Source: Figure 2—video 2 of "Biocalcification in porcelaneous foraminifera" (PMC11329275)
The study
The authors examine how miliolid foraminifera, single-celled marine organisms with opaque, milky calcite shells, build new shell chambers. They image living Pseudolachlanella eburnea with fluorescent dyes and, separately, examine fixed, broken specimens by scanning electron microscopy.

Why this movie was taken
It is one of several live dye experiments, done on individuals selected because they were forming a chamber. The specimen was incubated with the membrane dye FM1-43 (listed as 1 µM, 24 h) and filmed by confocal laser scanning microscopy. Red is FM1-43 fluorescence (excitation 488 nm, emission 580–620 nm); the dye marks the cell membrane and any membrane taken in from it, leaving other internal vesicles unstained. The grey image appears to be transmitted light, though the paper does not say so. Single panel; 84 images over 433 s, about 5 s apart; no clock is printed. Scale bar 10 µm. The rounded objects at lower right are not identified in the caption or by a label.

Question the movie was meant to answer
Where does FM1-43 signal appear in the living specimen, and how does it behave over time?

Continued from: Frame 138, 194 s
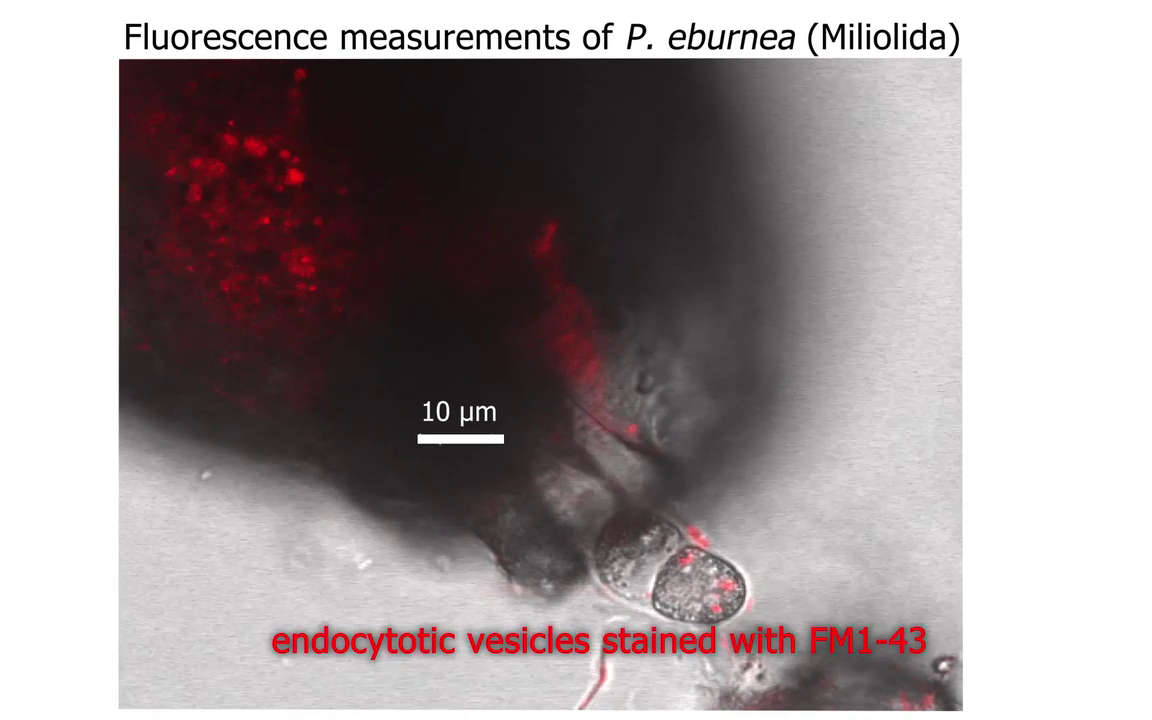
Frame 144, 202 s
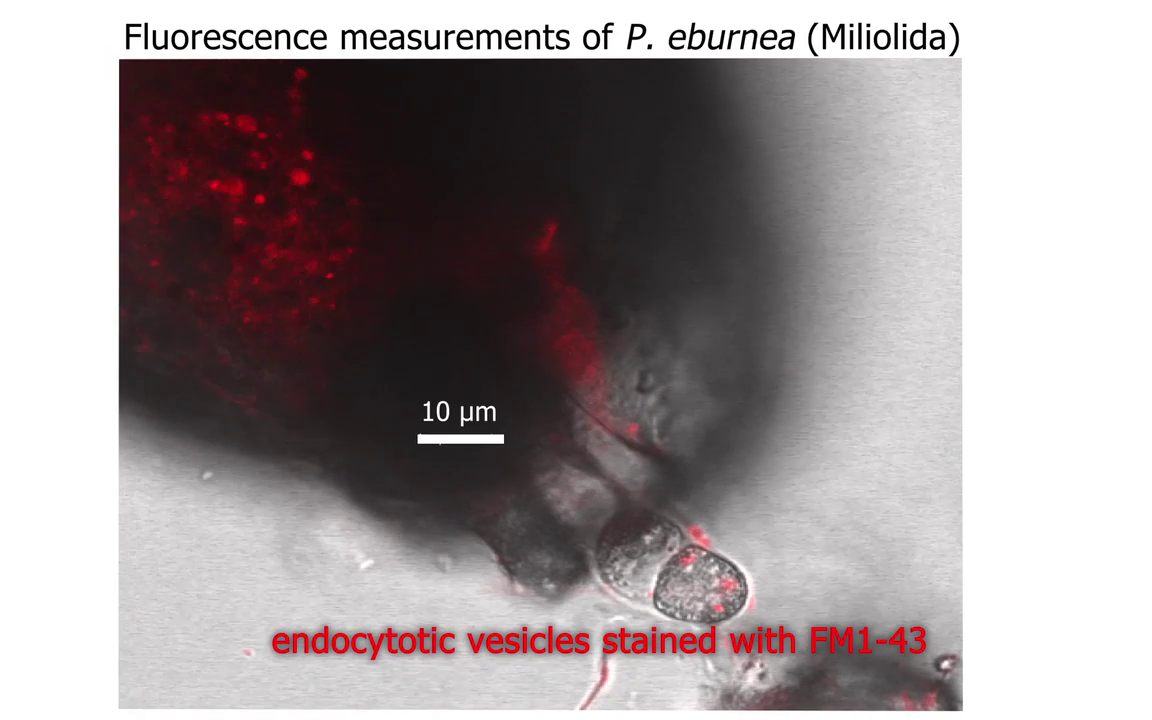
The cytoplasm now shears more strongly, with the former travelling pair splitting further as one member stalls. The round FM1-43-labelled body stays within about 0.5 µm, while its partner, if identities hold, moves about 2.5 to 3 µm deeper into the shell (roughly 0.3 µm/s), widening their gap from about 6 to 9 µm. Stream and stationary cytoplasm may thus lie only micrometres apart, though docking on the cytoskeleton could also hold the round body.

A large unlabelled region, about 8 µm across, now stands out on the side toward the shell edge, with labelled haze at about a third of its usual level. A dark area of similar height already lay at the deeper edge of the imaged cytoplasm at 194 s. If it is the same one, it has travelled about 9 µm toward the strand side and shell edge, near 1 µm/s, against the pair's direction. Counter-flowing cytoplasm carrying a large unstained organelle, vacuole or alga would fit; a shift through focus could add to it, and its contents are unknown.

The grainy clump toward the shell edge gives way to scattered puncta, so its earlier gathering did not last. Bright compartments appear beside the dark region, too changed to trace confidently. The upper beads and outer strand stay put, arguing against whole-specimen drift.

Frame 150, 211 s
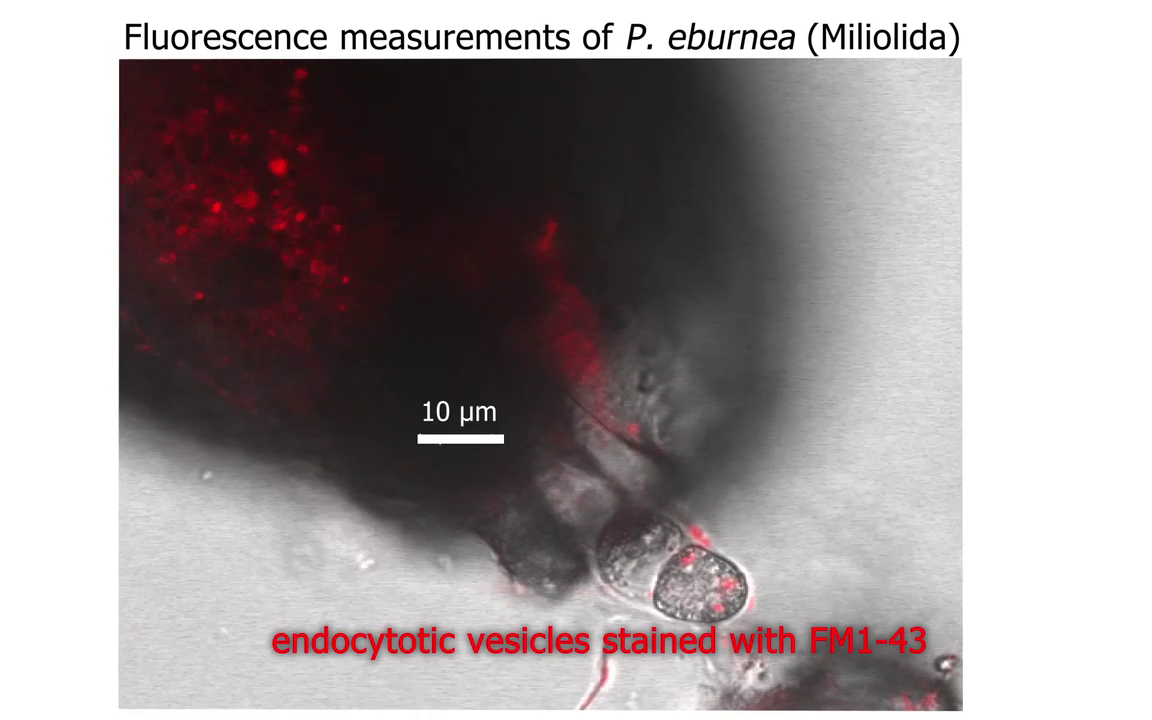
The cytoplasm now carries the large unlabelled region farther toward the strand side and shell edge, while labelled cytoplasm nearer the beaded row goes the other way. The dark region shifts about 6 to 7 µm by 211 s (roughly 0.8 µm/s) and keeps nearly the same area, about 8 µm across. A small labelled punctum beside it, if it is the same one, makes a similar move and stays at its flank, as if both ride one stream. Keeping its size while moving favours a discrete body, perhaps a large vacuole, an engulfed alga or the nucleus, over a passing gap between streams. It has no clear FM1-43 rim, so nothing here shows that its membrane came from the cell surface, though a thin rim could be too faint to resolve.

Near the beads, the round body, if it is the one that stalled, drifts about 3 µm away from the strand. Opposite movements on either side of the cytoplasm suit counter-streams or a turning eddy rather than a simple reversal. Bright compartments now crowd the margin the dark region left behind, and the labelled ones it moved into have faded or been displaced, though the pattern changed too much in one update to settle most identities. The upper beads and outer strand stay put, so this remains internal redistribution.

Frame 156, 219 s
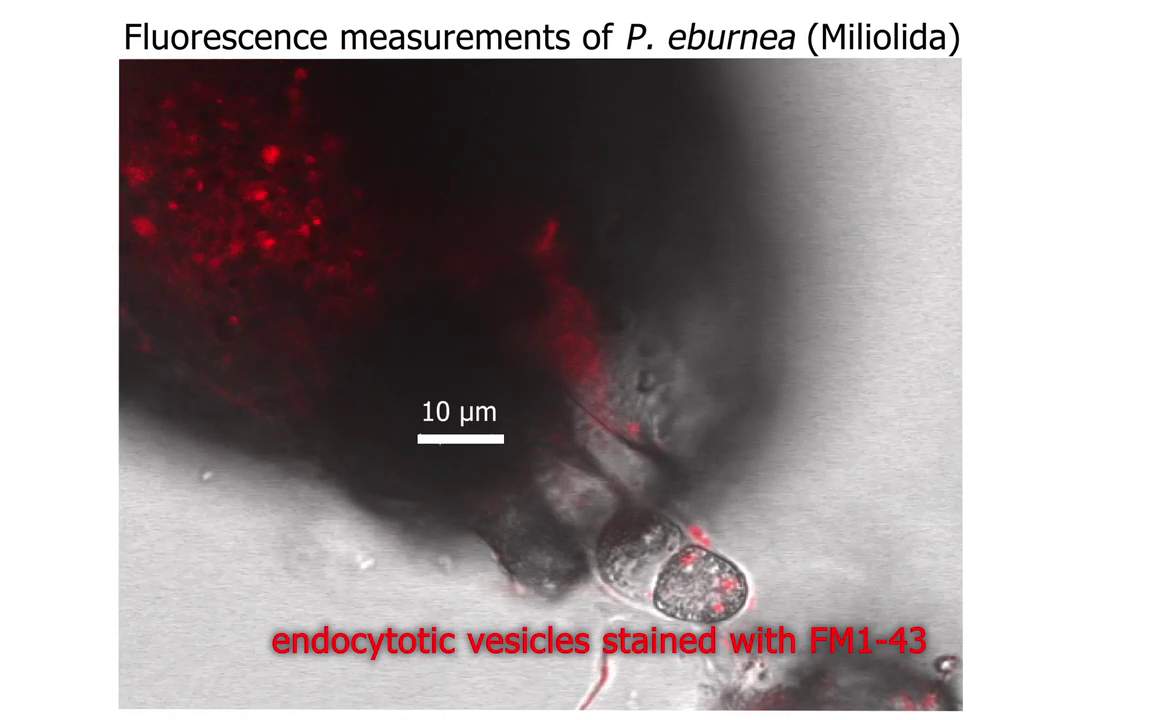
The cytoplasm keeps carrying the large unlabelled region, now more slowly and toward the shell edge. By 219 s the region has shifted about 4 µm farther (roughly 0.5 µm/s) and keeps nearly the same area, with less contrast against the dimmer cytoplasm there. FM1-43 haze and compartments occupy part of the place it left. The small punctum at its flank has moved about 5 µm in a similar direction. Several updates at nearly constant size strengthen the case for one discrete unstained body on a curved path, though its identity stays open.

Near the beaded row, the round labelled body moves about 1.6 µm away from the outside bodies (roughly 0.2 µm/s), if identities hold, while its large neighbour shifts about 1.4 µm sideways, toward the strand side. Cytoplasm on the shell-edge side and beside the beads thus still moves in opposite directions, as counter-streams or a slowing eddy would. Two bright compartments, one about 2.5 µm wide, appear deeper in the shell, probably carried or refocused into the section. Small dark gaps persist among the labelled bodies, while the upper beads and outer strand stay fixed.

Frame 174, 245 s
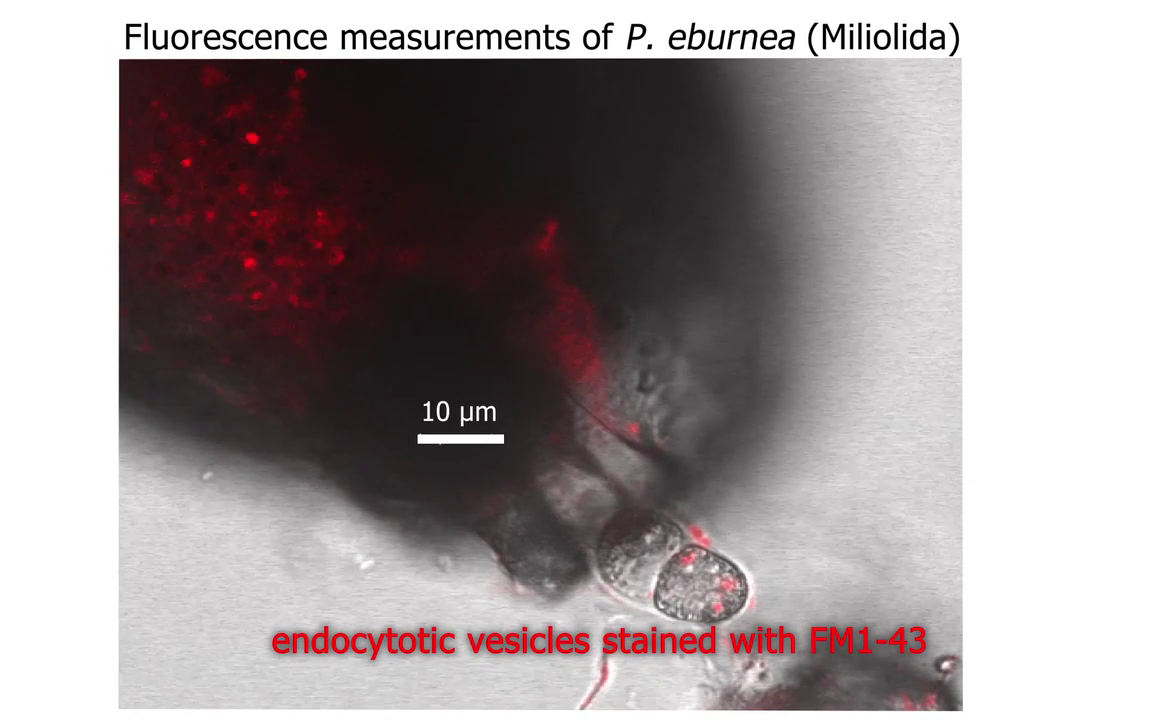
The cytoplasm has slowed, and its parts no longer share one stream. If identities hold, the round FM1-43-labelled body travels only about 3 µm over 26 s, still heading deeper into the shell (near 0.1 µm/s). A compartment nearer the shell edge goes roughly 3 µm outward by 228 s, then turns and follows broadly the round body's direction. This fits weak counter-streams with shear between them, or cargo switching direction on tracks.

The large unlabelled region nearly stops by the shell edge at 228 s, looks smaller and less dark, and is no longer distinct by 236 s. It probably sank out of the section or was overlain by labelled cytoplasm; nothing shows that it collapsed. By 245 s the round body looks smaller and two large compartments deeper in have faded, while small puncta and haze fill the side toward the shell edge, again consistent with cytoplasm passing through the section. Many small dark gaps persist, and one ragged body at the strand-facing margin now looks partly ring-like, as labelled membrane around an unstained lumen would.

A brighter labelled patch appears just beyond this margin by 236 s and persists, lying in the very faint band that has spanned the gap to the strand from the start. It may be cytoplasm or a vesicle blurred by the shell; it is not seen to cross.

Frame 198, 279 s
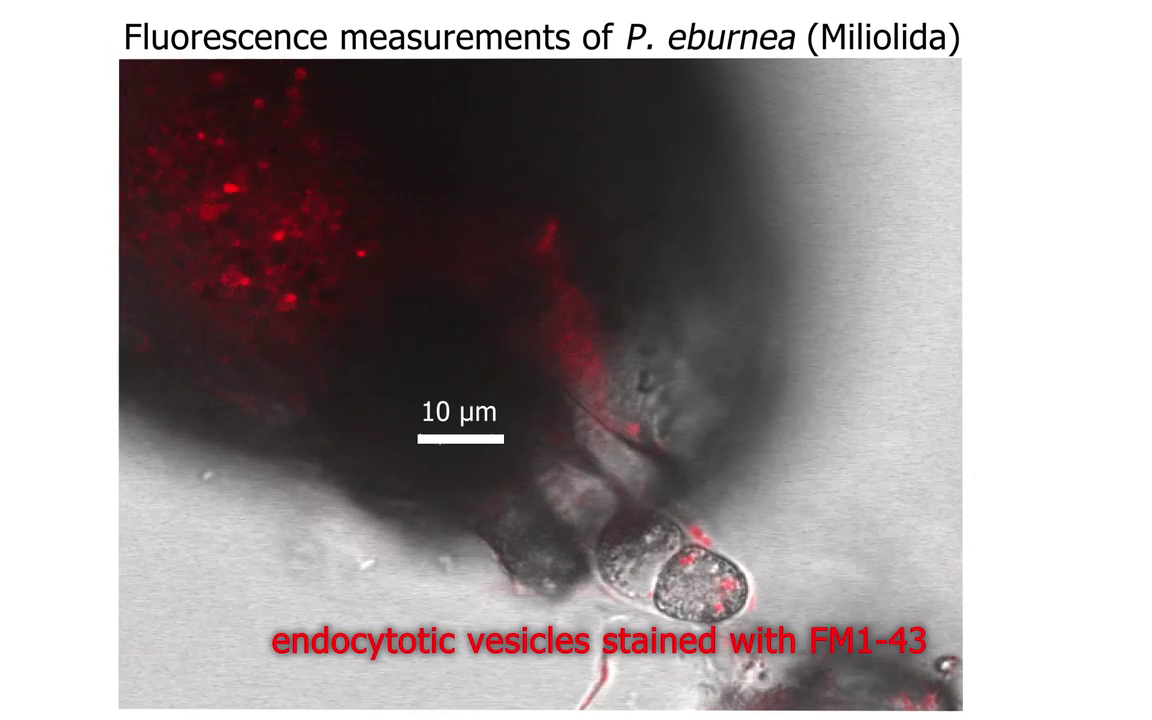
The cytoplasm keeps stirring its labelled compartments slowly, then quickens locally toward the end. If identities hold, the round FM1-43-labelled body creeps at about 0.1 µm/s until 273 s, then moves about 2.5 µm deeper into the shell by 279 s while shrinking and dimming. A fainter neighbour shifts the same way over about half that distance, while another bright compartment nearer the strand takes a slanted course, about 4 µm overall. This graded, diverging movement fits renewed shear, or cargo on separate tracks.

Compartments brighten at 256 s, blur by 262 s and give way to larger, irregular bodies by 279 s, two of them toward the shell edge. Repeated exchange favours cytoplasm turning through the optical section over new uptake, though clustering or fusion could contribute.

A small bright compartment reaches the strand-facing margin by 279 s, its origin uncertain, and remains about 20 µm from the strand. The brighter patch beyond that margin fades back by 262 s, so it was a brief event, while the faint band behind it stays as it was. The band may connect cytoplasm and strand, but no transfer along it is seen. The upper beads and strand stay fixed.

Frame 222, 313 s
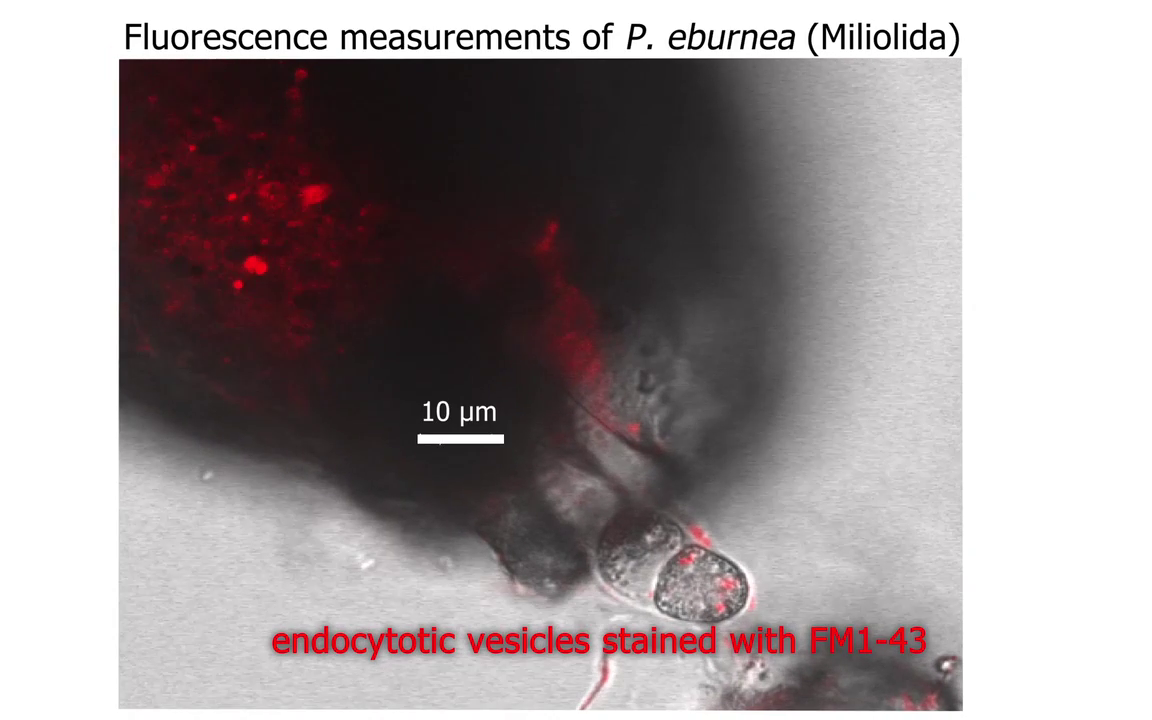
The cytoplasm goes from a brief run into mixed motion, with one labelled compartment nearly stationary while others pass it. If identities hold, an FM1-43-labelled body moves about 6 µm deeper into the shell by 296 s, then stays within about 0.5 µm through 313 s. It now has two lobes and is nearly 3 µm across. The lobes neither merge nor separate, so they could be two tethered vesicles, one constricted compartment, or stalled fusion or fission.

A small compartment first runs alongside it, then turns back toward the strand side, covering about 4 µm in the last update (roughly 0.5 µm/s). Closer to the beaded row, a bright body and a ring-like neighbour shift about 2.5 µm the opposite way. A turning eddy with a slow centre fits, as does docking beside active tracks.

The small compartment at the strand-facing margin is gone by 290 s, with no crossing seen. Dark round gaps persist; the upper beads and strand stay fixed.

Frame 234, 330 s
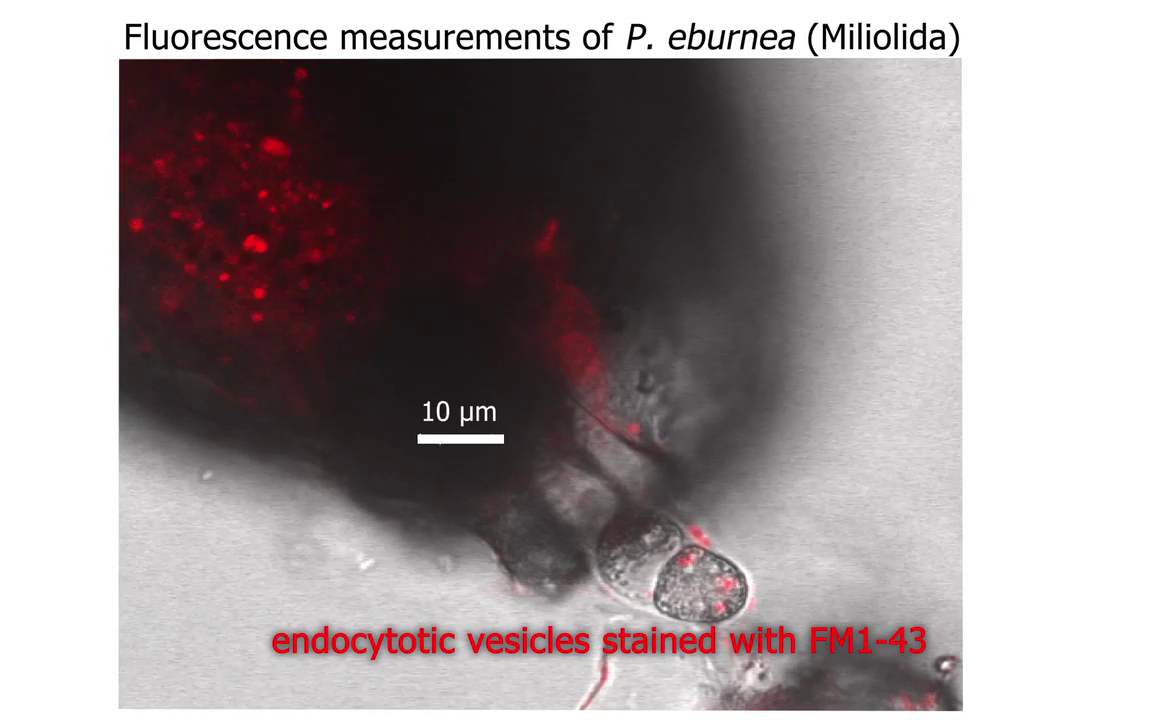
The cytoplasm now moves more rapidly near the beaded row than deeper in, so a velocity gradient runs across only about 10 µm. If identities hold, the large FM1-43-labelled body nearest the beads travels about 5 µm in one update (roughly 0.6 µm/s) and another 3 µm by 330 s, heading away from the strand. The two-lobed body moves only about 3 µm in total, broadly the same way. This suits a shearing stream, but the two-lobed body is no longer stationary, so my slow-centred eddy needs that centre to drift.

Its lobes stay joined while their axis appears to turn slightly. That favours tethered vesicles or one constricted compartment over fusion or fission in progress, though neither is excluded. The ring-like body is no longer recognisable.

Many small labelled compartments appear toward the strand-facing margin, probably carried or refocused into the section. Dark round gaps stand out among them, consistent with abundant unstained vesicles or organelles. The upper beads and strand remain fixed.

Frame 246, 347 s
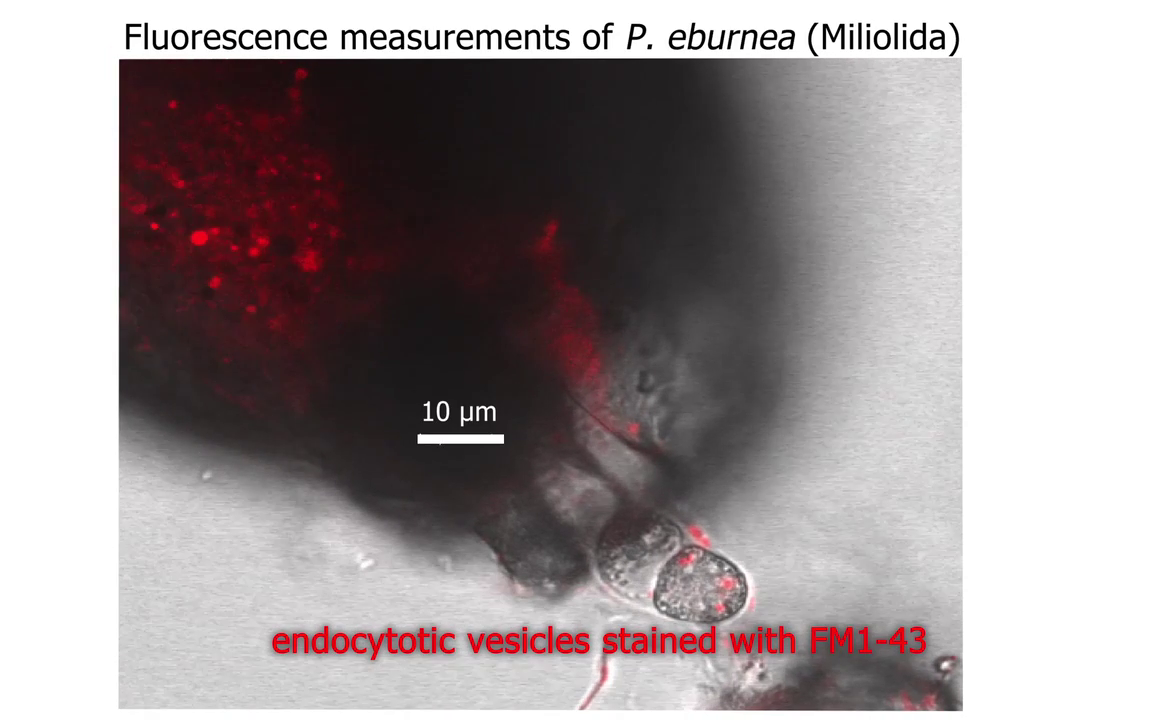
The cytoplasm has switched from its run into the shell to a gentler, uneven return. At 338 s the two-lobed FM1-43-labelled body has dimmed, and two smaller bright spots, about 1.5 µm apart, lie within about 1 µm of its former lobes; a similar pair remains there at 347 s. Probably it is partly leaving focus, or its two members are loosening, so this shows neither fusion nor fission. A separate round body, about 2 µm wide, appears about 8 µm deeper by 338 s. It most likely arrived or rose into focus there, since becoming the two-lobed body's successor would need about 1 µm/s while nearby compartments shifted only about 1 to 3 µm.

By 347 s the round body and two compartments beside it move about 2 µm toward the strand side (roughly 0.2 µm/s), while an irregular clump near the margin shifts about 1 µm and others barely move. That fits a weak, sheared backflow. The large body near the beads dims, then disappears, probably leaving focus.

A dark gap about 2 to 3 µm wide beside the clump stays recognisable within about 1 µm, favouring a discrete unstained vesicle or organelle. The upper beads and strand stay fixed.

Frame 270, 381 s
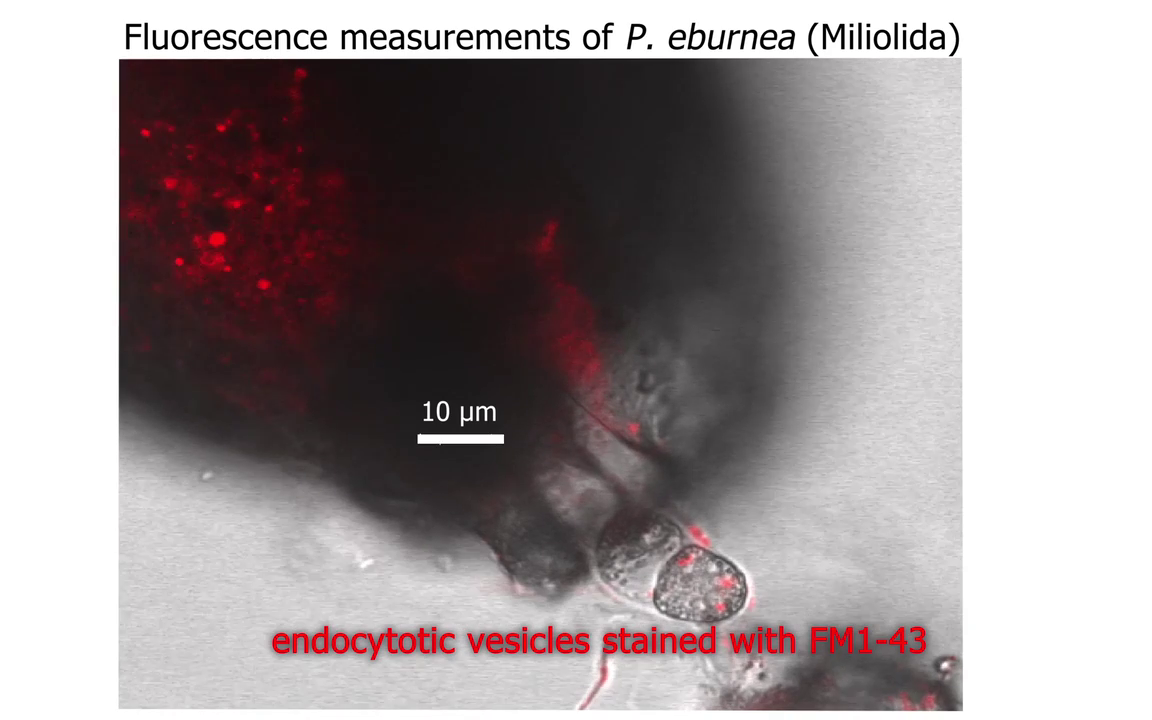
The cytoplasm now streams back toward the strand side, turning the weak return seen at 347 s into a longer run. If identities hold, an FM1-43-labelled compartment toward the shell edge creeps about 6 µm by 381 s (near 0.2 µm/s), while a clump near the beaded row appears by 358 s and covers about 9 µm (roughly 0.4 µm/s) before fading. The faster side is again next to the beads, as in the inward run at 330 s, so one shearing stream that reverses direction fits well; its motors remain unseen.

The large round body is missing at 364 s, and one like it appears by 375 s, then moves about 2 µm toward the strand. It may have returned to focus, or a smaller-looking neighbour may have risen into it. A ragged cluster of labelled membrane beside it changes sides by 381 s, suggesting local turning if it is the same one.

One small compartment reaches the strand-facing margin at 358 s but then vanishes, with no crossing seen. Dark gaps persist; the upper beads and strand stay fixed.

